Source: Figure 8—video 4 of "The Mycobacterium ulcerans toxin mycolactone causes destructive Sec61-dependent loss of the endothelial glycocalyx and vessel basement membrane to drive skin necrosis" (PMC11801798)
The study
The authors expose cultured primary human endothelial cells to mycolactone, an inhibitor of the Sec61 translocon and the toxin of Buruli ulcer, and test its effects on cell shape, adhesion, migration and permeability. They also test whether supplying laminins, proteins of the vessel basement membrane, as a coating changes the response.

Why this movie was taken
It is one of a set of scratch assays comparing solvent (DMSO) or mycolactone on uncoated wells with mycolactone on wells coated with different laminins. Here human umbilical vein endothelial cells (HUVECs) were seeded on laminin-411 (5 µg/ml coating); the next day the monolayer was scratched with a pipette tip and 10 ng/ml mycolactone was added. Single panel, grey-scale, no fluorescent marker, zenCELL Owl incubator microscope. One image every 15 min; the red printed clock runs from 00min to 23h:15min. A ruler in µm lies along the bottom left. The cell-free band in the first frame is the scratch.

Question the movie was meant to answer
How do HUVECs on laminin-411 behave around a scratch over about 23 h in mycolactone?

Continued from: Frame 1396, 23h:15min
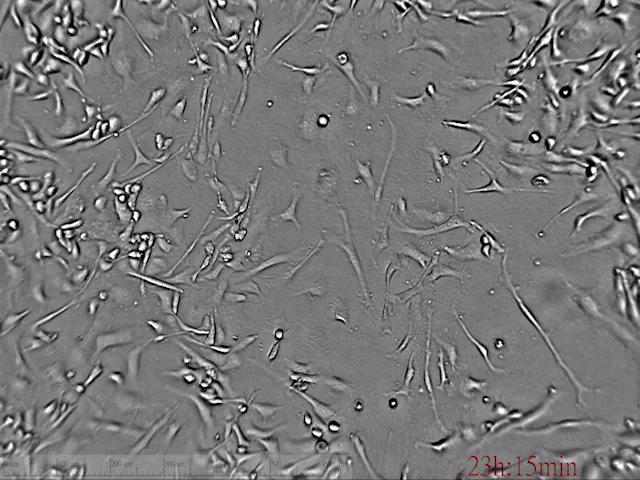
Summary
Endothelial cells close a wound by gripping laminin through integrins, pushing out actin protrusions and pulling neighbours along through cell–cell junctions. Sec61 block should stop replacement of many surface and matrix proteins, so deficits should emerge as existing stocks run down. Over the first 1.5 h, many contracted edge cells respread. Both fronts then advanced together, narrowing the wound from about 650 µm to roughly 190–300 µm at 7 h. Cells divided and re-adhered during this phase. From 7–8 h, leaders separated from followers and advance became patchy. Between 12h:30min and 15 h, scattered cells occupied the former gap without rebuilding a sheet. Bare-looking spaces then opened within the original sheets by 18 h. At 23h:15min, slender, branched cells, cords and rounded clusters remained. Traction and some adhesion therefore outlasted cohesion, although junctions and integrins were never directly seen.

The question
On laminin-411 in mycolactone, HUVECs first migrate as a sheet, then cross the wound as increasingly separate cells; they mostly remain attached but do not restore a monolayer. The movie answers this descriptive question clearly. The frames at 00min, 02h:00min and 07h:00min show the advance, 12h:30min shows scattered crossing, and 23h:15min shows sheet loss even far from the wound.

The companion movies help with cause. In solvent, both fronts stay mostly coherent, fill the scratch by 12h:30min and are still a sheet at 23h:15min, so the late breakdown here is probably the toxin's. In uncoated mycolactone, leaders scatter from about 8–10 h and the sheet ends as slender, separate cells, much as on laminin-411. Smooth, bare-looking area grew from 15 h to 23 h in both toxin wells (about 14 to 28% uncoated, 18 to 31% on laminin-411) but fell from 5 to 1% in solvent. By this crude measure laminin-411 gives no clear rescue; single fields with different wounds, cell densities and focus cannot exclude a modest delay.

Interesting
1. Rounded cells became pairs that flattened, often within 15–45 min, until about 11 h. Division and re-adhesion may draw on proteins made before the block; in a fibroblast line the toxin arrests cells in G0/G1 (PMC4705457), so cells already past that point might finish. I am confident of several mitoses, not of this explanation. Track chromatin and daughter spreading against DMSO, adding toxin at different cell-cycle stages.

2. Cohesion loosened at the wound edge around 7–8 h, but clearly within the sheets only by 15–18 h. Free edges may reveal junction loss sooner; the coherent solvent front makes ordinary scattering less likely. The sequence is fairly secure; the cause is not. VE-cadherin was about halved by 24 h in mycolactone-treated dermal endothelial cells (PMC4504485), but direct activation of the actin regulator N-WASP has also been proposed (PMC4705457). Image VE-cadherin and integrins, including in unwounded sheets and Sec61-resistant cells.

3. A thread reached about 300 µm at 23h:15min, while other cells lengthened and shortened, and beaded clusters kept rearranging for hours. Some adhesions may fail to release while contraction continues, with many contracted cells still alive. Confidence is low, because two cells could lie end to end. Label membranes and nuclei, add a death marker, image focal adhesions, and inhibit ROCK or myosin.

